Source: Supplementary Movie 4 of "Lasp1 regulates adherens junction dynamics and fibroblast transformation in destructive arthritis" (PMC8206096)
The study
The authors study fibroblast-like synoviocytes (FLS), the fibroblasts of the joint lining, in rheumatoid arthritis. They use hTNFtg mice, which overexpress human TNF and develop destructive arthritis, and ask what the adaptor protein Lasp1, which binds F-actin, does in these cells.

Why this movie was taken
It is the Lasp1-knockout half of a pair; the other movie shows hTNFtg FLS that still have Lasp1. Here the cultured FLS come from hTNFtg/Lasp1-/- mice. They were transduced with a lentiviral Life-Act-GFP construct, which labels F-actin, and filmed live by confocal fluorescence microscopy at 37 °C. There is one panel, in greyscale: brighter means more Life-Act-GFP signal. The paper states imaging for one hour with one image every 2 min, but the file has 80 frames, more than that would give, so the true time per frame is unsure. No clock or scale bar is seen in the frames examined.

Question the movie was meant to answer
How do the F-actin cytoskeleton, the cell edges and the contacts between neighbouring cells behave over time in arthritic FLS that lack Lasp1?

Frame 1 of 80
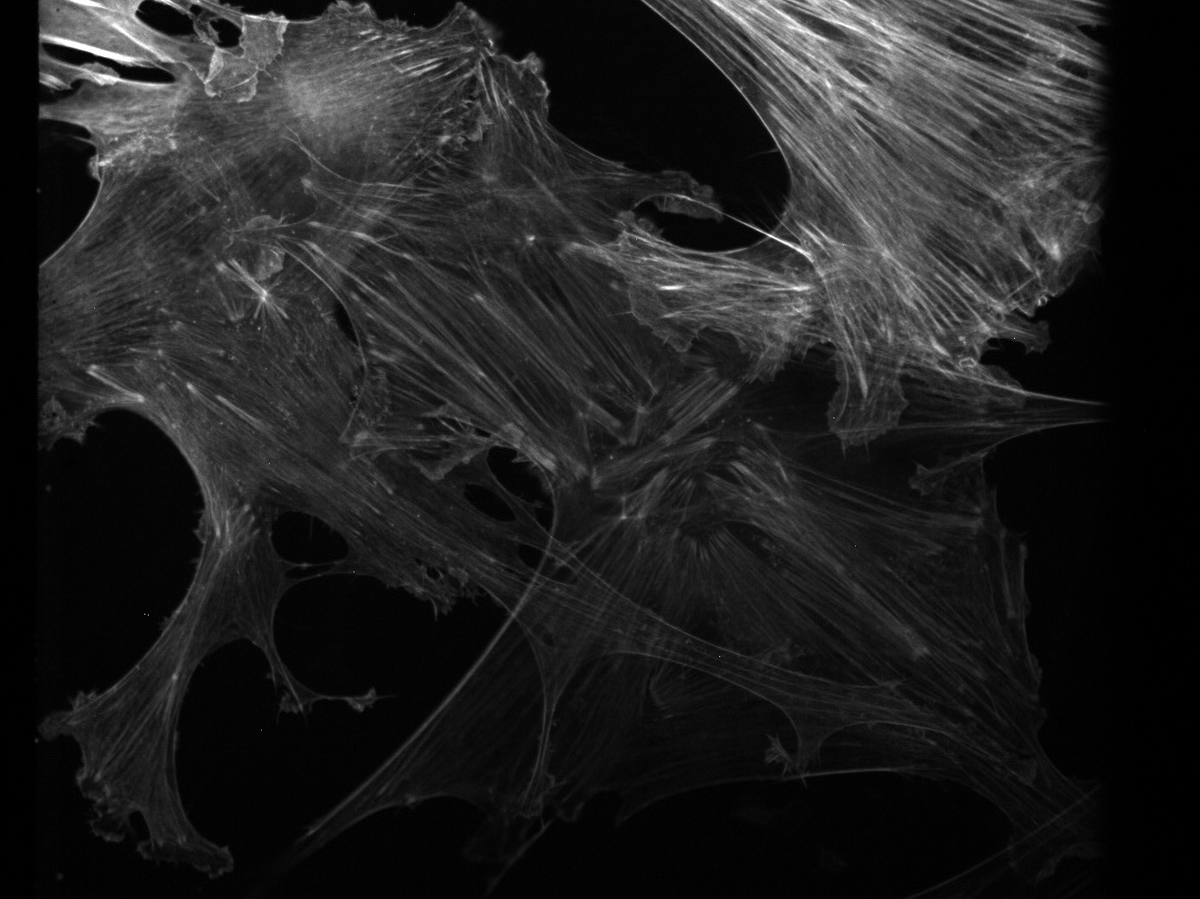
These arthritic synoviocytes are spread and under tension, building contractile actin cables while pushing out thin sheets at parts of their margins. In the joint lining, such fibroblasts form a connected layer, joined largely through cadherin-11. Chronic TNF makes them invasive, and they then erode cartilage and bone. Movement depends on actin polymerising at the leading edge, myosin pulling on stress fibres anchored at focal adhesions, and contacts that form and release. In other cells, Lasp1 sits at adhesions and membrane extensions, so this knockout tests how edges and contacts behave without it.

Life-Act-GFP shows that the cells still assemble long, parallel stress fibres without Lasp1. Smooth, inward-curving edges strung between attachment points suggest contractile pull, while frilled margins look like lamellipodia and ruffles. Neighbours crowd and overlap, with one cell's fibres crossing another's at an angle. The strongly labelled cell lays a broad, ragged-edged lobe over or under a dimmer neighbour, and a taut actin bundle spans the gap beside it. Whether these overlaps are true junctions cannot be told from F-actin alone. Differences in brightness between cells probably reflect reporter expression as much as actin content. One frame cannot show which edges are advancing or which contacts will last.

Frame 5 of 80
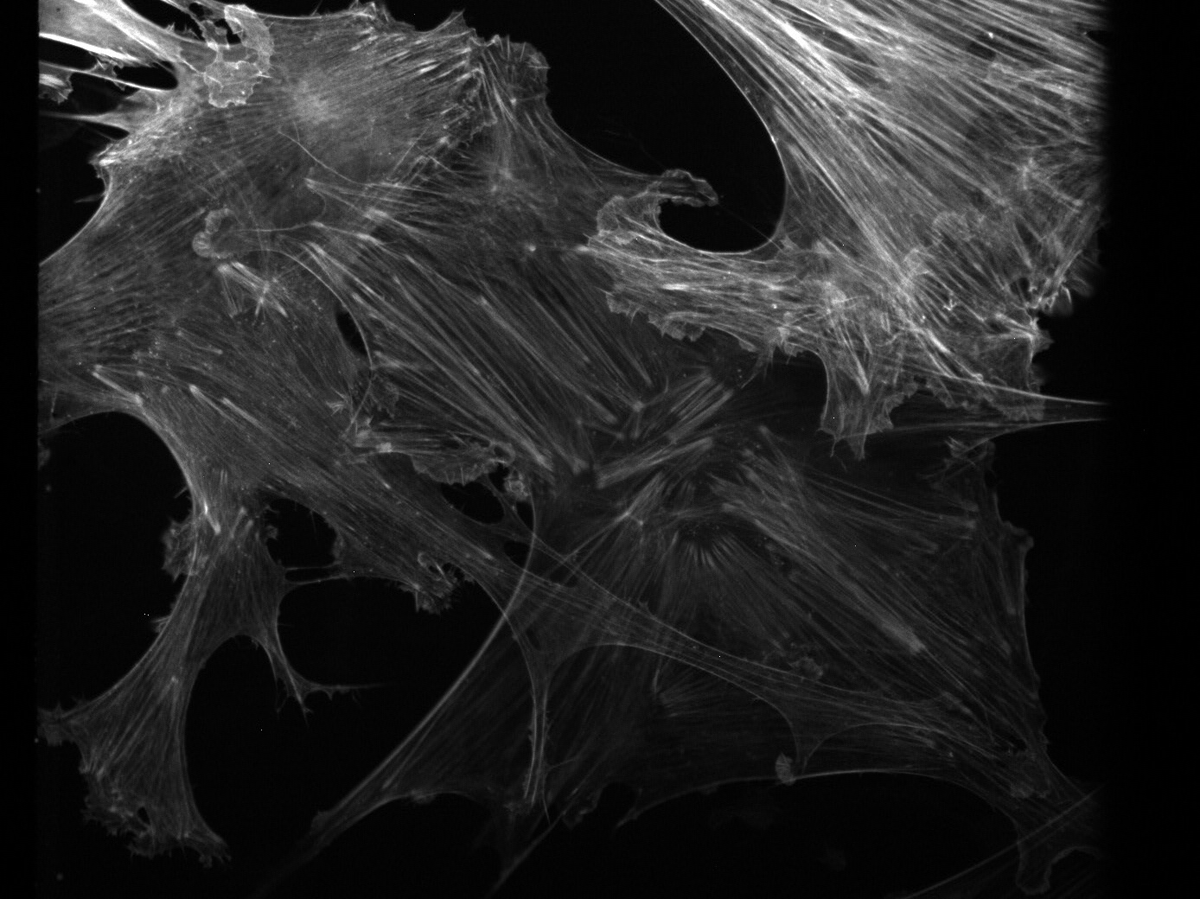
The cells are remodelling their edges quickly while their internal contractile scaffold stays mostly in place. The long stress fibres of the central cells keep their positions and angles, so their adhesions are probably holding, while thin actin sheets around them extend and fold back. One process lying across a neighbour pushes a small ruffling tip further over it, changing shape from frame to frame. Near the centre, another lamella spreads into the small gaps between cells and partly fills them. Both fit branched, Arp2/3-driven actin growth, and so far neither edge visibly stops on meeting a neighbour.

The strongly labelled cell loses the taut bundle across its gap by frame 2, leaving a smooth concave margin. The bundle probably detached or was drawn into that edge; a break under tension is also possible. The cell's ragged lobe keeps reshaping over its neighbour, so this overlap persists while a nearby link is lost. Without the Lasp1-positive control, none of this can be credited to the knockout.

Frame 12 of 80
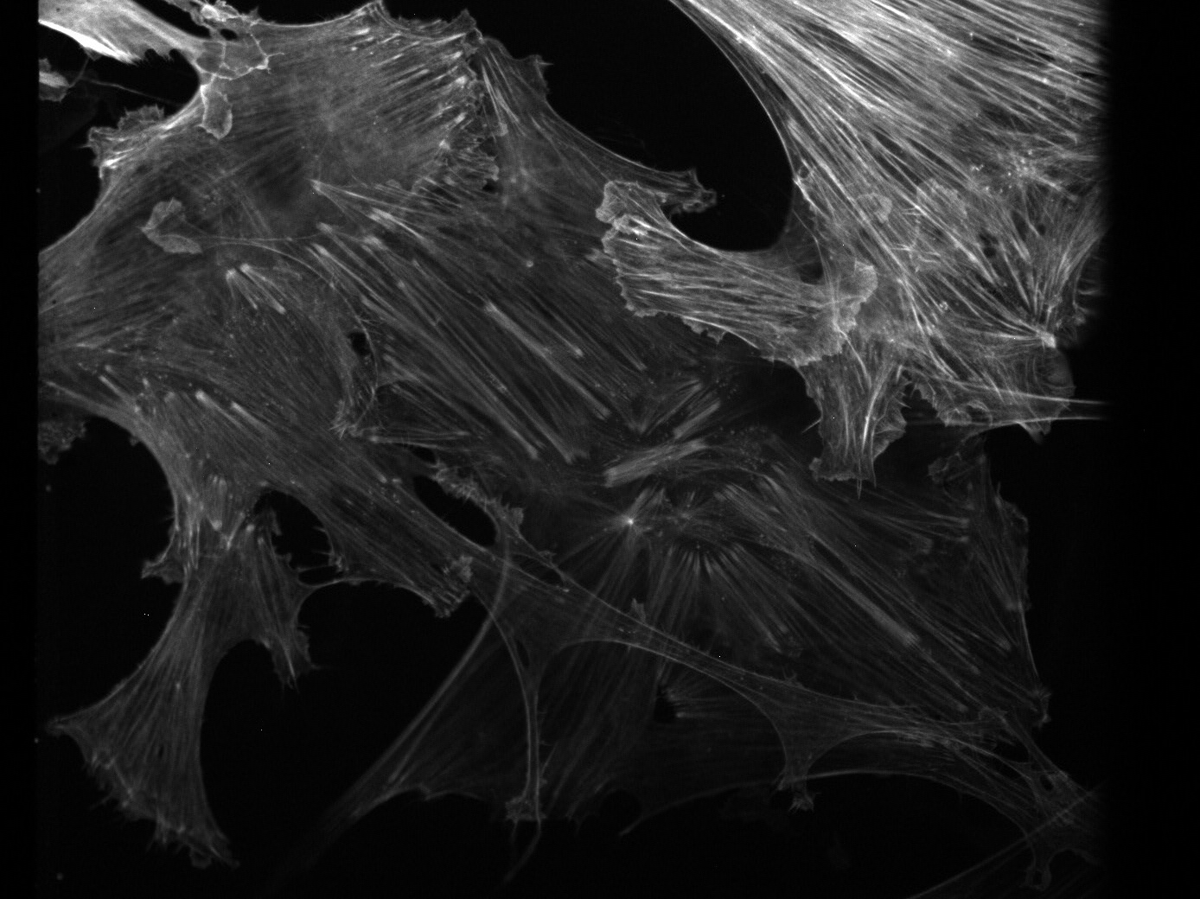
The cells are exchanging contacts and protrusions while most of their contractile scaffold holds: the central stress fibres keep their angles as margins around them advance and withdraw. The process lying across a neighbour extends further, its tip opening into a ruffled fan behind a thin stalk, so this overlap has not stopped its protrusion. The strongly labelled cell also pushes its downward lobe outward, with actin bundles behind the ragged edge, probably coupling new membrane to adhesions.

Elsewhere retraction wins. The lamella that had been filling the central gap withdraws by about frame 9, reopening it before a ruffled edge reappears alongside, so that closure was only temporary. The bright cell at the upper left edge loses its spiky strands step by step, leaving threads and small remnants, as when myosin pull outlasts adhesion. The forked cell below draws in a slender tip and broadens that arm.

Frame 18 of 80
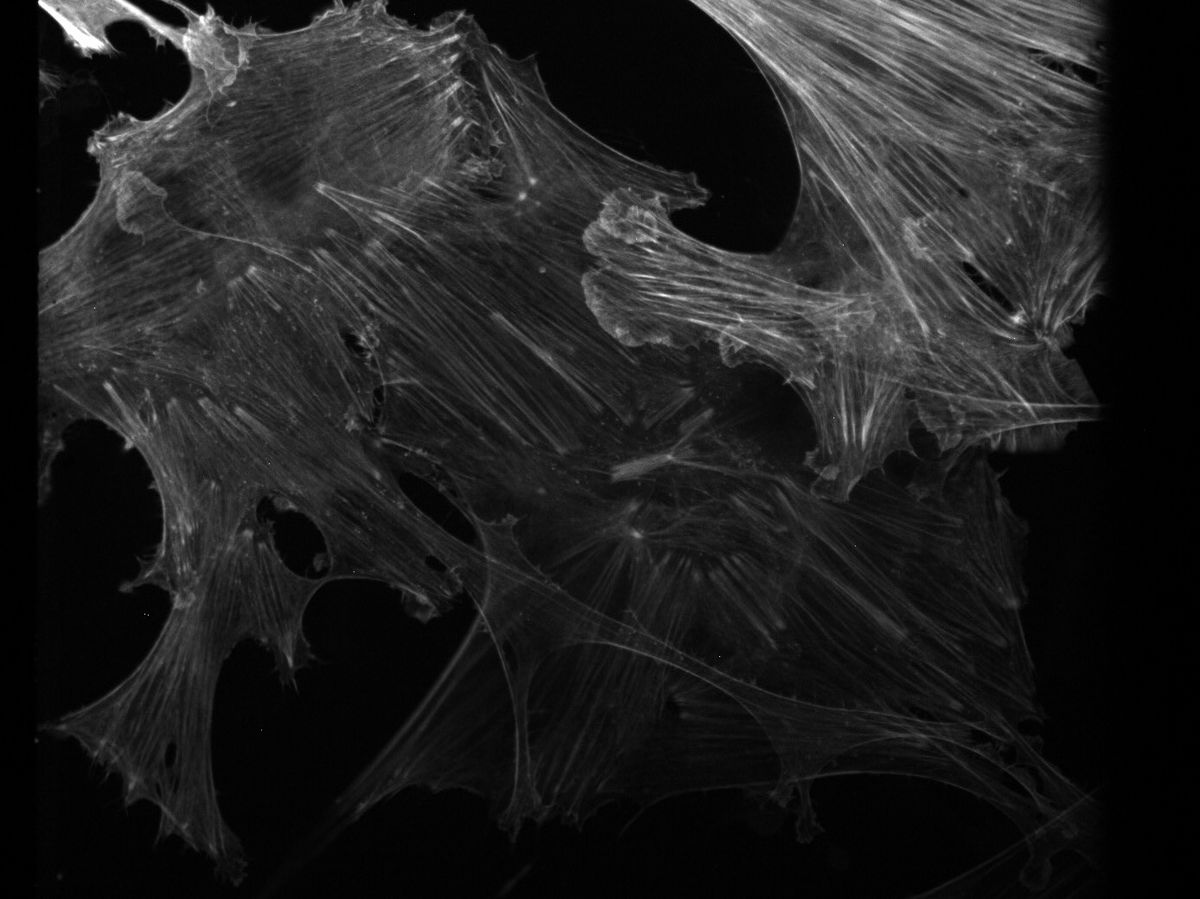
The cells keep crawling over one another while several margins pull apart, so protrusion and contraction run side by side. The strongly labelled cell carries its sideways lobe further across its neighbour, its tip broadening into two rounded lamellipodia ahead of long actin bundles. Its downward lobe widens, then narrows to a spiky tip by frame 18, so that advance stalls. A compact actin patch at the lobes' base sharpens by frame 14 and then disperses, probably a short-lived dorsal ruffle. The slender process keeps lengthening behind its fan, with no sign of contact inhibition.

Tension dominates elsewhere. The ruffled edge beside the central gap withdraws, leaving a smooth-rimmed opening, and small holes spread along a nearby cell border. A slit opens between stress fibres of the strongly labelled cell by frame 17, suggesting that a thin sheet parted, or that two overlapping cells separated. The bright cell at the upper left keeps retracting, its lacy strands gathering into a ruffled clump. Central stress fibres largely persist.

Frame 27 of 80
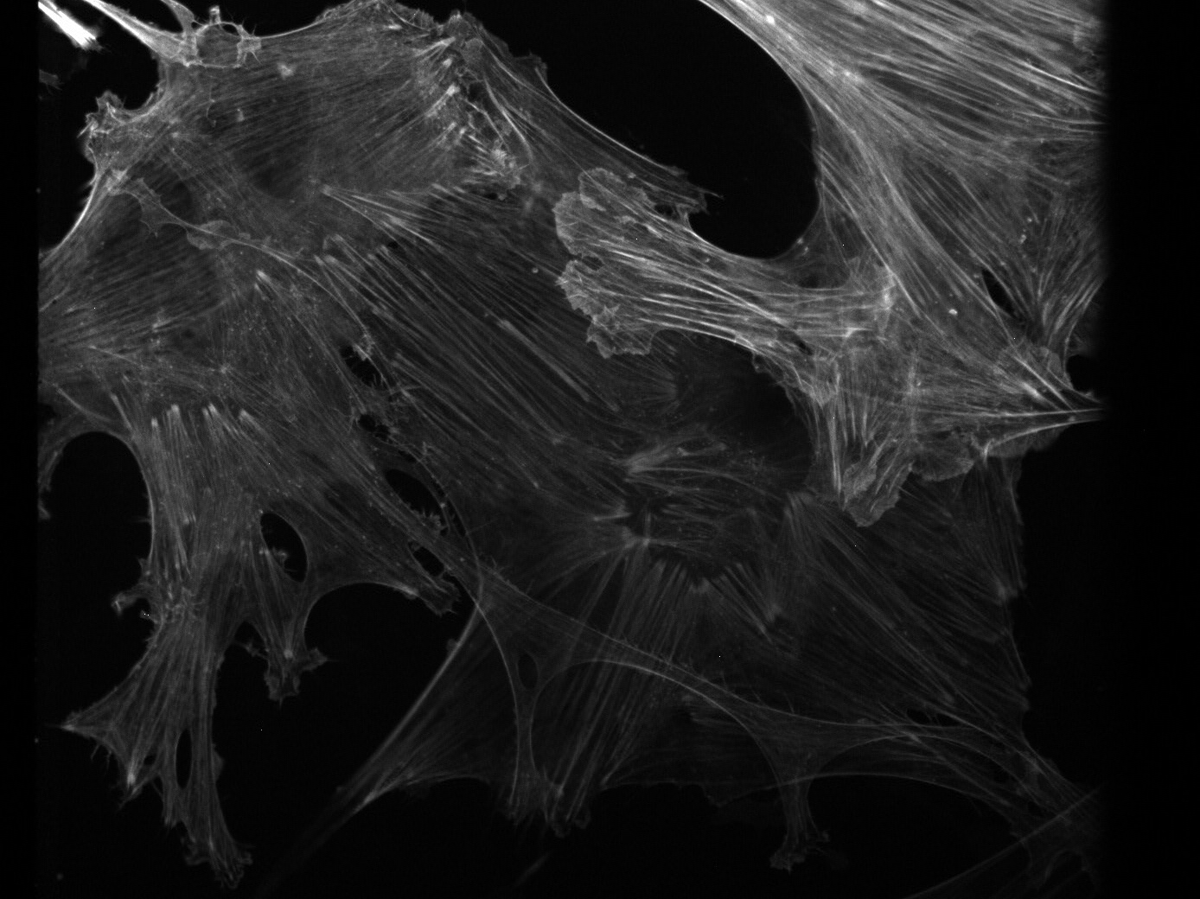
The strongly labelled cell material keeps advancing over its neighbour, but through short cycles of spreading and folding. The sideways lobe gains a little ground as its two rounded lamellipodia break into several ragged fans. The downward lobe recovers from its stall, widening by frame 23 and ending as a longer, folded tip, with ruffles spreading along the margin beside it. A third fan, at the base of the lobes and facing away from the sideways front, opens by frame 19 and dims by frame 27. The lobes may therefore belong to a separate cell overlapping the large stress-fibre cell, rather than being its own extensions.

The left-hand cells re-aim their contractile scaffold: steep bundles with bright upper ends spread up from the forked arms into a region of oblique fibres. Either one cell is building fibres toward new adhesions, or the forked cell is sliding past its neighbour. The slender process reverses, its fan shrinking and its tip thinning; contact-induced withdrawal or lost adhesion could explain this. Spiky strands edge the holes along the central border, suggesting that neighbours are parting while tethers remain. In the central cell, thick horizontal bundles loosen and rearrange, probably reflecting local adhesion turnover.

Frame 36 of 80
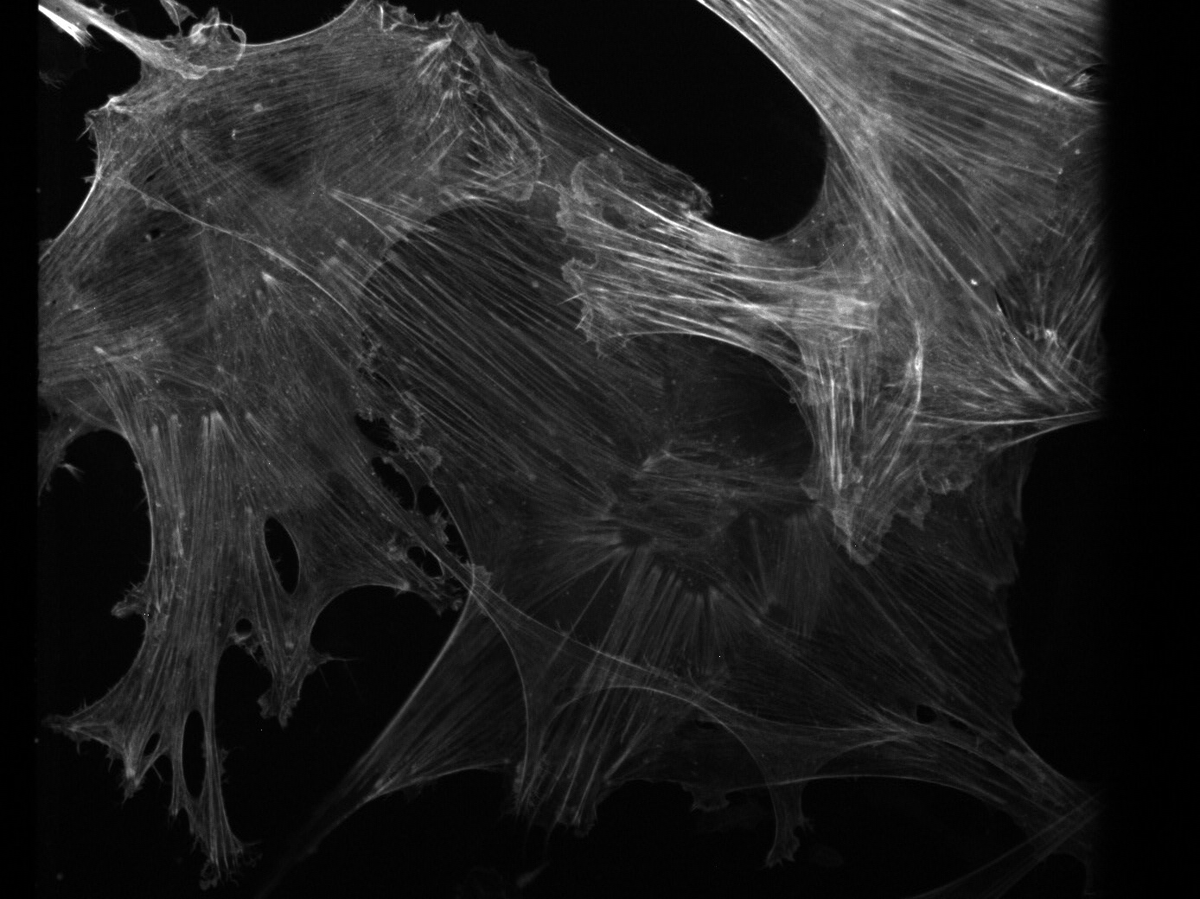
The strongly labelled material shifts from spreading to pulling. Its sideways lobe stops gaining ground, the ragged fans thinning until actin bundles run almost to an indented front, while the downward lobe narrows into a spike that still lengthens slightly. A curved bundle brightens along the lobes' far side from about frame 31, perhaps a contractile arc marking a cell's rear edge. That would favour a separate overlapping cell. The slit beside the stress fibres narrows, fitting cells sliding past each other better than a torn sheet.

The upper-left cell's overlap on the central cell also withdraws, leaving a smooth concave rim by frame 31 with the central cell's fibres exposed inside it. Its folded margin nearby now lies against the stalled lobe, so contact may be restraining protrusion, but weakened adhesion could too. The slender process loses its fan, leaving a straight, probably taut strand. Just below it, a pinprick opens at frame 33 inside a dim oval crossed by fine fibres, and by frame 35 it is as dark as cell-free gaps, so thin cytoplasm is probably being perforated there; a fainter spot appears above the strand. Along the central border, curled ruffles partly refill the upper holes while lower ones persist.

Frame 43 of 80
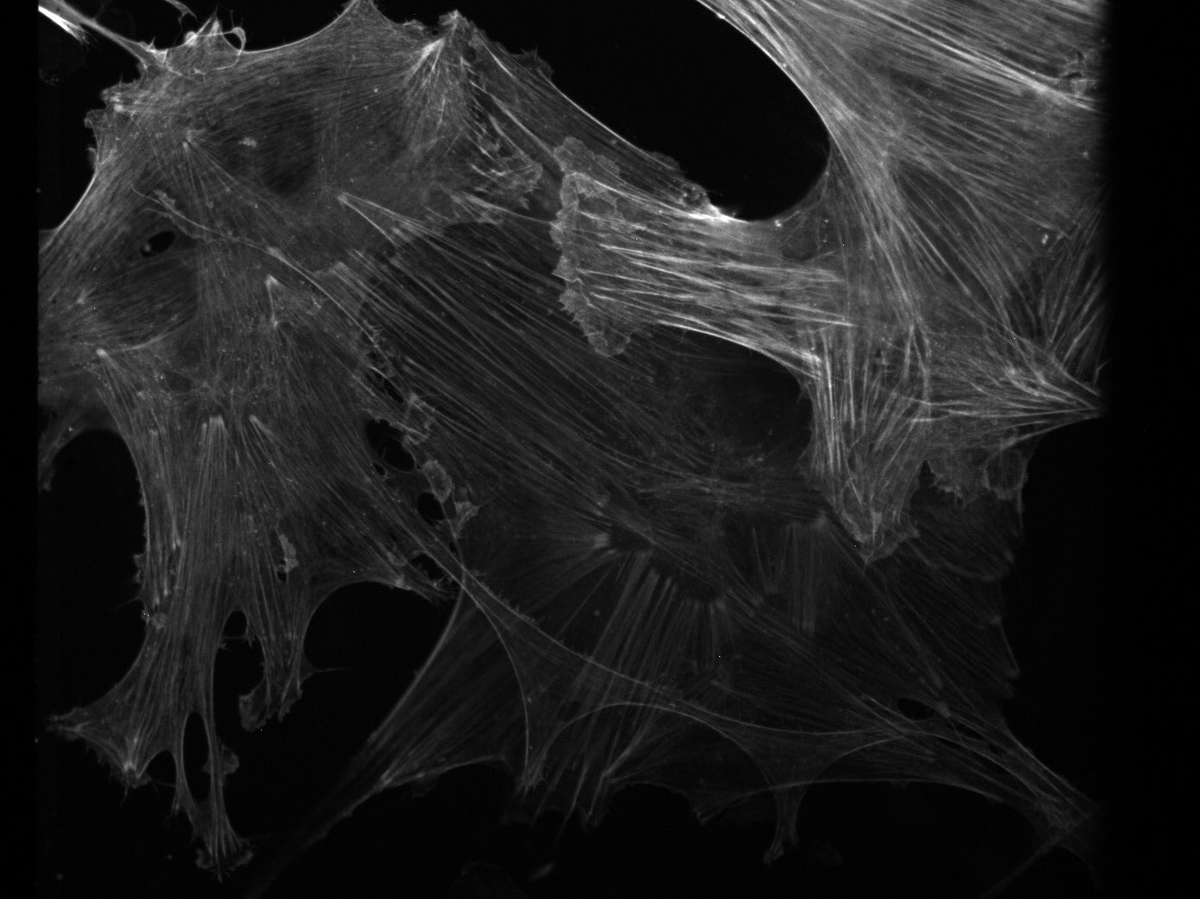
The strongly labelled material returns from pulling to spreading, but mostly sideways. Ragged lamellipodia fill the notch in its sideways front by about frame 41, and a lower corner bulges out by frame 43, so the front widens while gaining little ground. Actin bundles end just behind this fringe, suggesting that new adhesions support it. The downward lobe flares around frame 37, then narrows again without net advance. At the gap rim, actin concentrates where the upper-left cell's folded margin meets the lobe, probably a compressed ruffle or strained contact.

In the left-hand cells, the perforation below the slender process widens more than tenfold in area and keeps a smooth rim, while the fainter spot above closes by frame 40, so such openings can enlarge or heal. The long slit in the forked cell narrows and is filled by a ruffled patch, while upper holes along the central border reopen, so their earlier refilling was temporary.

The curved bundle beside the lobes and the central cell's horizontal actin band both dim as fibres soften across the field after frame 37. Focal drift could explain this as well as disassembly, which leaves the bundle weak evidence for a cell's rear edge.

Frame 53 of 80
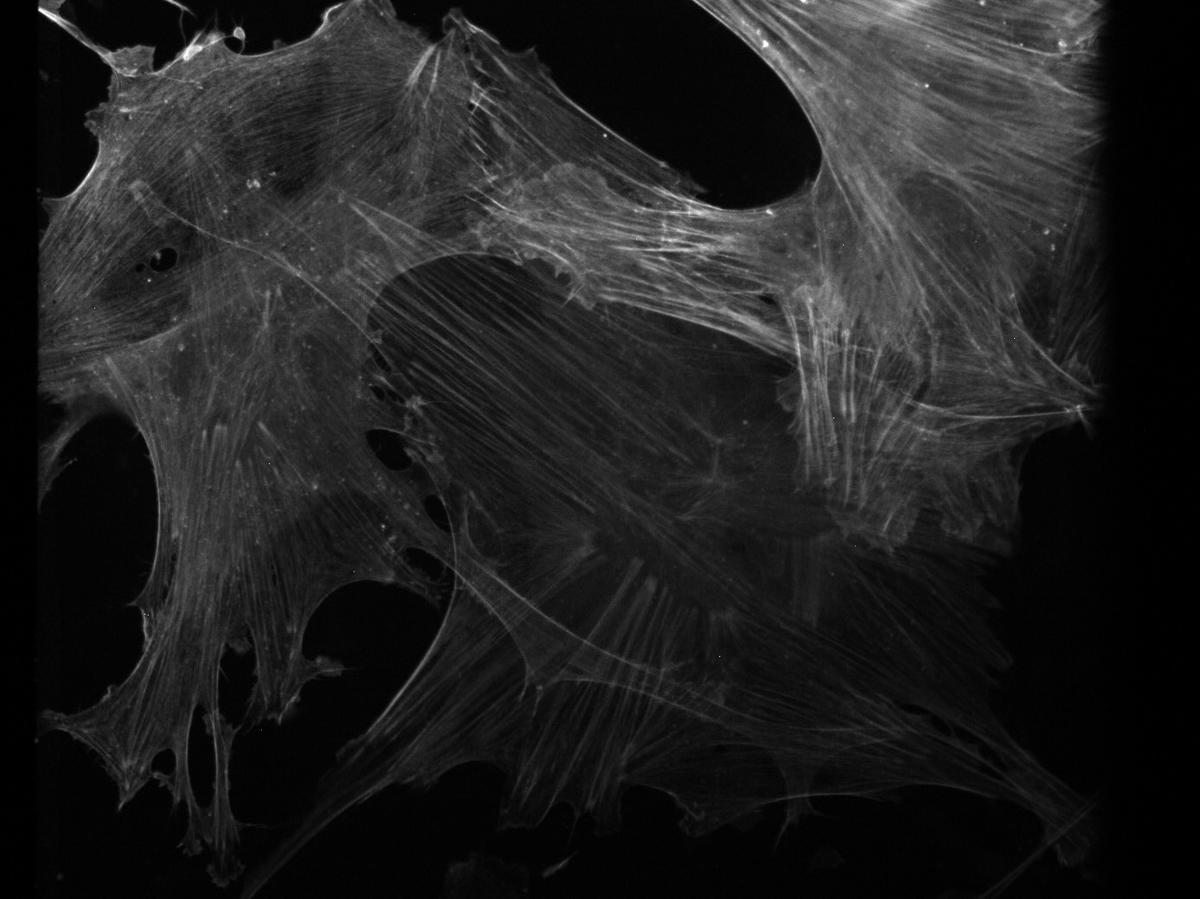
The strongly labelled material breaks its stall and pushes across the upper-left cell's folded margin, so that contact is no barrier, contrary to my earlier suggestion. Its sideways front advances only on the gap-facing side, mostly between frames 46 and 48, while the lower corner stays nearly fixed. Actin bundles follow and swing toward the new front, probably as fresh adhesions take up the pull. The actin concentrated at the gap rim flares into ruffles at frame 45, then collapses to a smooth, taut edge, fitting a brief ruffle better than a lasting junction.

A small hole opens at the lobe's base by frame 46 and remains, perhaps because diverging protrusions pull on thin cytoplasm or part overlapping layers. Beside it, the downward lobe sprouts a tongue with a rounded lamellipodium by frame 50; its fringe fades by frame 53, though neighbouring fans broaden the overall front. Holes persist along the central border. Several central fibre ends blur, but a focal shift could explain this.

